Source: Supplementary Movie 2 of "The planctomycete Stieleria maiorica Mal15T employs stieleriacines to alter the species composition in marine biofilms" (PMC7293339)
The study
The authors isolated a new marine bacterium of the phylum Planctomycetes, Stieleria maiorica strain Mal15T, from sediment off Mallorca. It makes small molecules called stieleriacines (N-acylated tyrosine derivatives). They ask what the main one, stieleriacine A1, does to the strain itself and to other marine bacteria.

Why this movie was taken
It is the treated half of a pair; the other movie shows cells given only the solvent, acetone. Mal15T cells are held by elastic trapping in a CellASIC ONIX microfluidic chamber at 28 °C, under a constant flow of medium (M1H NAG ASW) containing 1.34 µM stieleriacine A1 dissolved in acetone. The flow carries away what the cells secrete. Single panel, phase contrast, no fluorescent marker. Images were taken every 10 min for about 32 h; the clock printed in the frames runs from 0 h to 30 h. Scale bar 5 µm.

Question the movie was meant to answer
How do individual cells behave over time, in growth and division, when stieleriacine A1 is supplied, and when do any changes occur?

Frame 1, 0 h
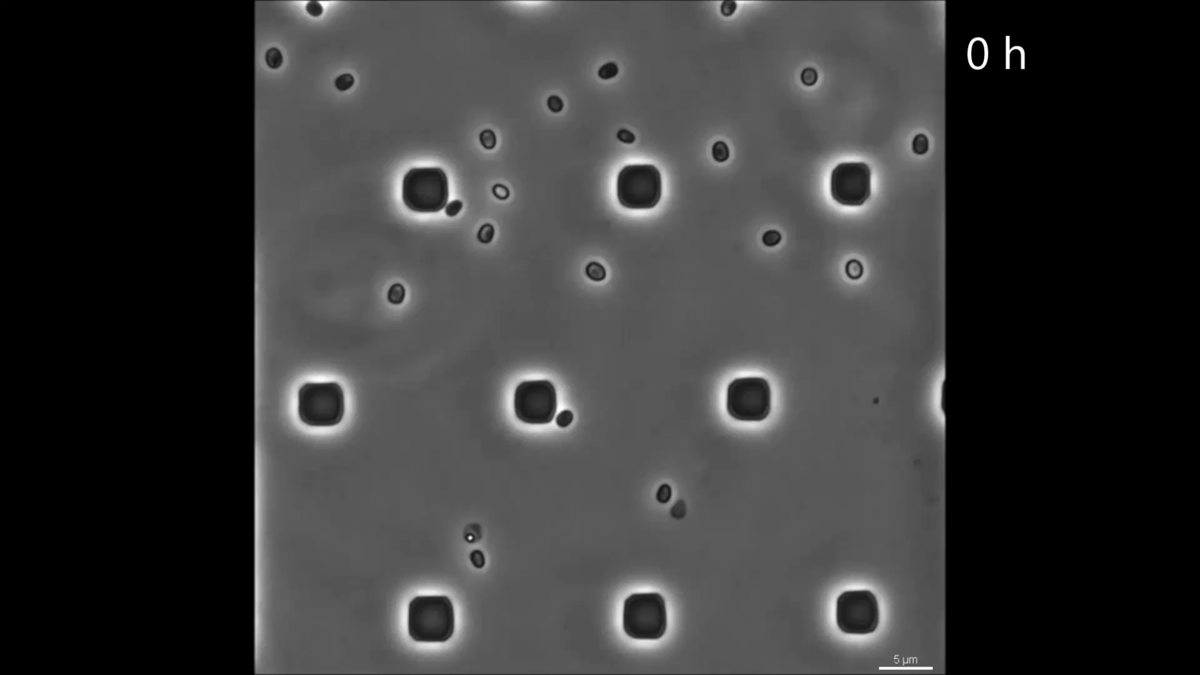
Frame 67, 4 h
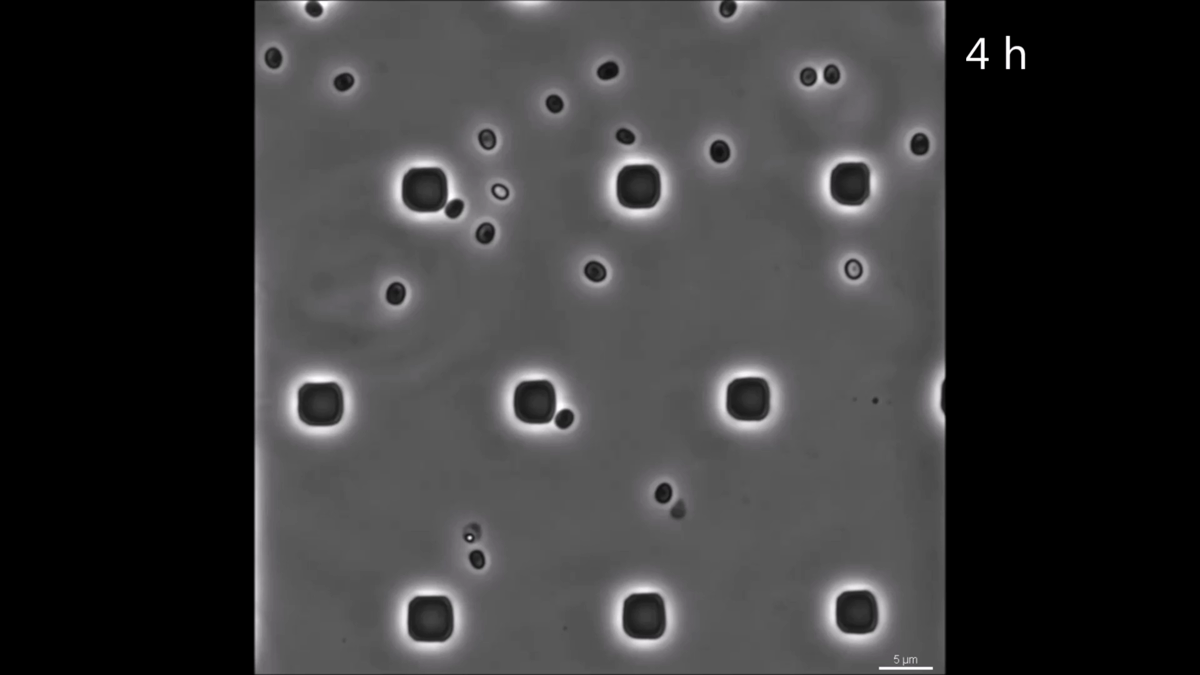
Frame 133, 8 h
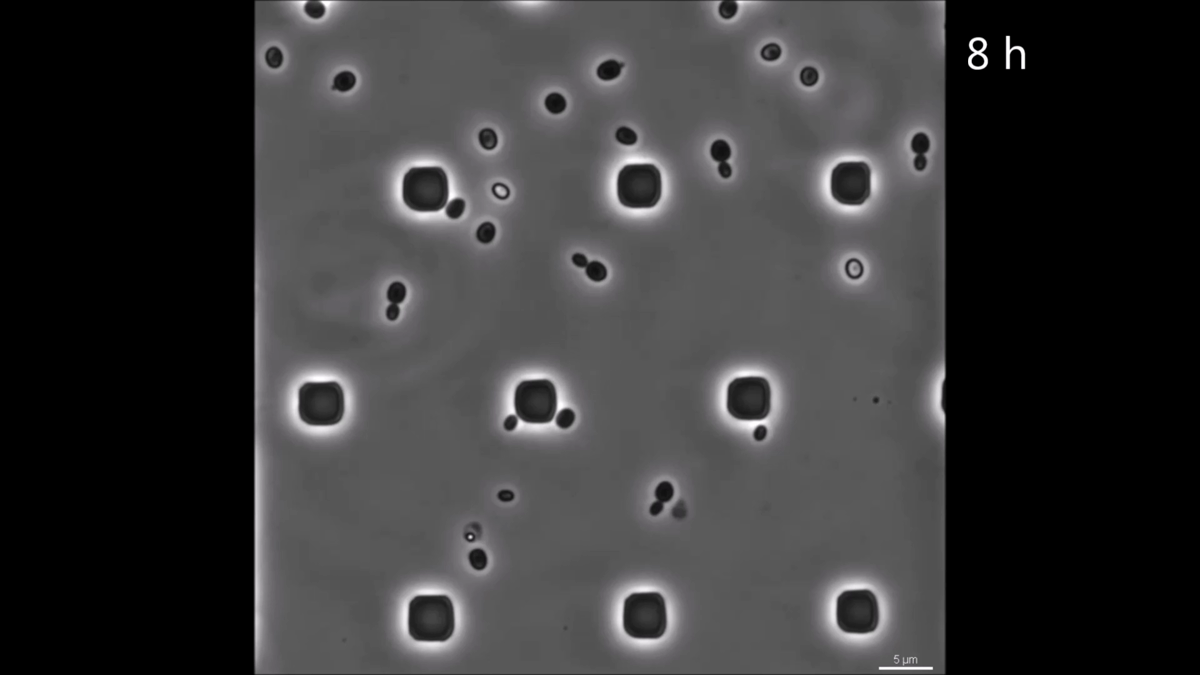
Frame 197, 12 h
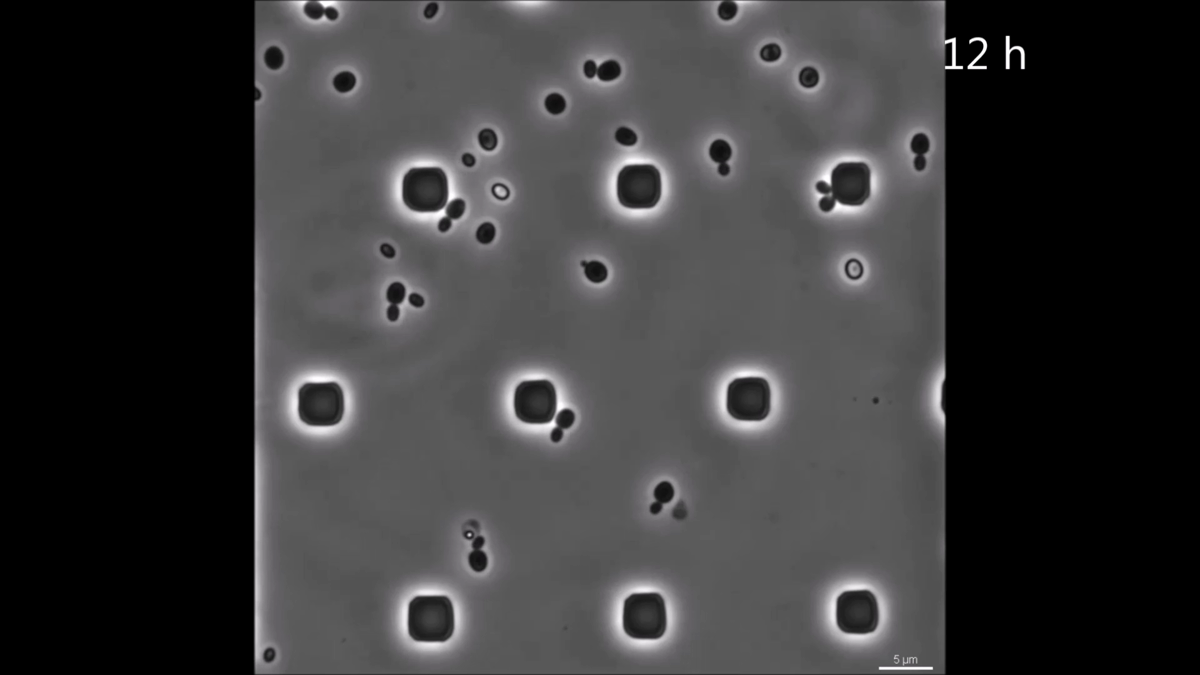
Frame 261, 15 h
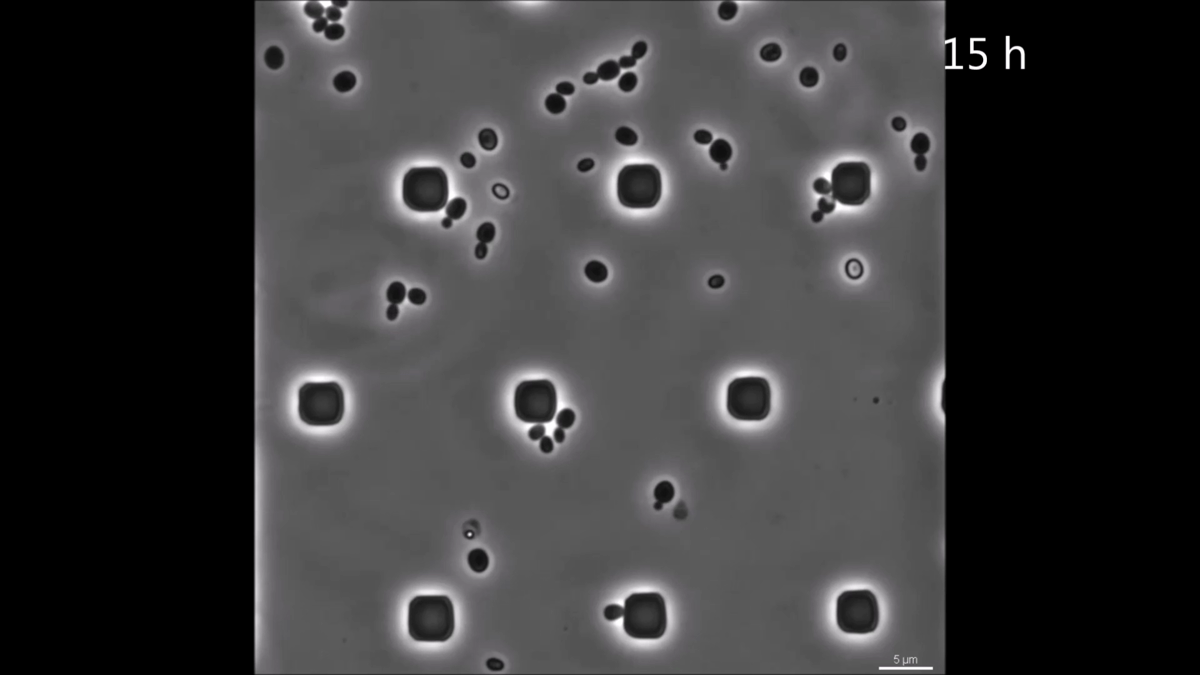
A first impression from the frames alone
The founders' lag resembles daughter maturation. Many founders begin with a paler centre and a dark rim, then enlarge and darken before their first bud (5.4 h at the earliest, 7–8 h for most). Free daughters later show the same pale-centred look, become rounder and darker after settling, and bud after about 4–7 h. The two intervals overlap. The apparent lag may therefore partly be a developmental transition from daughter-type to mother cell, rather than only adaptation to fresh medium. If so, any effect of stieleriacine A1 on lag could act on this transition. The optical match could also come from height in the chamber.

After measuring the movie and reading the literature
First-bud delay: waking cells versus maturing daughters
The cells that start these two movies take about as long to make their first bud as newborn daughters do, but they begin paler and grow slowly before speeding up, so they are not ordinary daughters, and whether they were once daughters or mothers cannot be seen.

What cannot be tested comes first: these movies do not show whether a founder, a cell present at time zero, was once a mother or a daughter. Trapping hides motility, and no sorted or exponential-phase inoculum was filmed. The first reader's proposal, that the founders' lag is partly daughter maturation, therefore stays open.

Part of it holds. Treated founders start pale-centred, enlarge, darken and bud at a median 6.4 h, the earliest at 4.5 h rather than 5.4 h. Settled small cells bud at a median 5.0 h, and 10 of 14 founders fall within their range. Both grow about 1.5-fold in area first. When unseen growth between release and settling is added, waiting times no longer differ in either movie (p = 0.13 and 0.43).

The close resemblance does not hold. Counting both movies, 23 of 23 budding founders grow faster in their last two hours than in their first two, against 9 of 18 daughters; 23 of 23 start slower, and 22 of 23 paler, than the daughter median of their movie. At the same area, treated founders are paler and 5.7 h from budding, daughters 1.2 h, though two founders overlap the daughters. The differences hold at three thresholds. With only the five isolated treated daughters the growth gap weakens to p = 0.07, while the control keeps it. Size is not a consistent difference: 7 of 14 treated founders start at or above the daughters' median bud size, but 0 of 9 control founders do. One ghost cell stays bright and constant in area beside darkening neighbours, so focus is unlikely to be the whole cause; two other ghosts read darker late for reasons not checked.

I infer recovery from an old culture: the preculture ran 72 h, near the growth plateau. The cause is untested, and chamber start-up could add to it. Starved daughters that recover and then mature fit too. Nothing links stieleriacine A1 to maturation: 30 against 32 images, one field each.

The paper's Fig. 3 shows enlarging, darkening founders and calls it lag; Supplementary Fig. 4 pools cell sizes; Supplementary Table 2 shows replicates differing more than treatments. I found no daughter first-bud time there. The nearest paper, on Gemmata, already reports 3-5.5 h for daughters against 2-4 h for mothers, and slow regrowth after stationary phase is known in E. coli. What is new is small: the daughter time in this strain, and its comparison with founders.

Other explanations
1) Ordinary daughter maturation is the whole lag. For: corrected durations and fold growth match. Against: start pallor (22 of 23), slow start and acceleration (23 of 23). 0.15.
2) Starved daughter-type cells both recover and mature. Fits most data, best in the control; needs sorted cells. 0.4-0.5 as a contributor.
3) Shrunken mothers recovering. Fits the 7 of 14 large treated founders; 0 of 9 in the control; no direct evidence. 0.3-0.4 as a contributor.
4) Chamber height or focus. Against: one ghost stays bright and unchanged in area; slow cells darken on their own schedule; growth differs as well. The other treated ghost and the control ghost read darker late, unexplained. Below 0.1 as the whole cause.
5) Start-up of the chamber (temperature, flow) slows every founder, while daughters arrive later. Not excluded: no newborn exists at time zero. Founders differ widely in timing, which argues against it as the only cause. 0.2 as a contributor.
6) A slow G1-like phase hidden while daughters swim. Bud-to-settling growth is small (154 to 166 px), but time without growth would be unseen. 0.15.
7) Stieleriacine A1 acts on maturation. Settle-to-bud 30 (treated) and 32 (control) images, one field each; not testable with these numbers. 0.05-0.1.

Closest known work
NEAREST: PMC2656463 (opened), Gemmata obscuriglobus time-lapse: mothers re-bud after 2-4 h, daughters after 3-5.5 h, called a lag; it cites 30 h for strain ICPB 4232. Same: a planctomycete daughter delay of this length. Differs: not compared with inoculum lag.
PMC8858994 (opened), E. coli leaving stationary phase: slower initial growth with culture age, delayed regrowth, phase-bright foci dissolving. Differs: polar foci, no dimorphism.
PMC11474046 (opened), Caulobacter: growth slowdown linked to G1, stronger in swarmers; a developmental rival.
PMC6952346 (opened), Planctopirus limnophila enlarges before budding.
PMC7378531 (opened), Stieleria neptunia: motile swimmers, later sessile.
PMC7293339: the source.
LEFT AS NEW: for this strain, a daughter first-bud time (18 cells, two fields) and its side-by-side comparison with founders.

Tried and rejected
Founders simply wait longer: withdrawn, since corrected daughter times do not differ (p = 0.13, 0.43). Size as the cause of founder wait: weak correlation (rho -0.27, -0.26; not significant) against -0.65 (p = 0.03) and -0.68 (p = 0.09) in daughters; small n. Threshold bias: rejected at three thresholds (the third failed). Crowding bias: with isolated daughters the control holds, but treated growth is only p = 0.07, n = 5. Founder motility: not testable. Treatment effect on daughter time: not testable with one field each. Selection: daughters that drifted away are not counted; non-budding founders are excluded from the 14 and 9. One incomplete control track in a check was repositioned in a check.

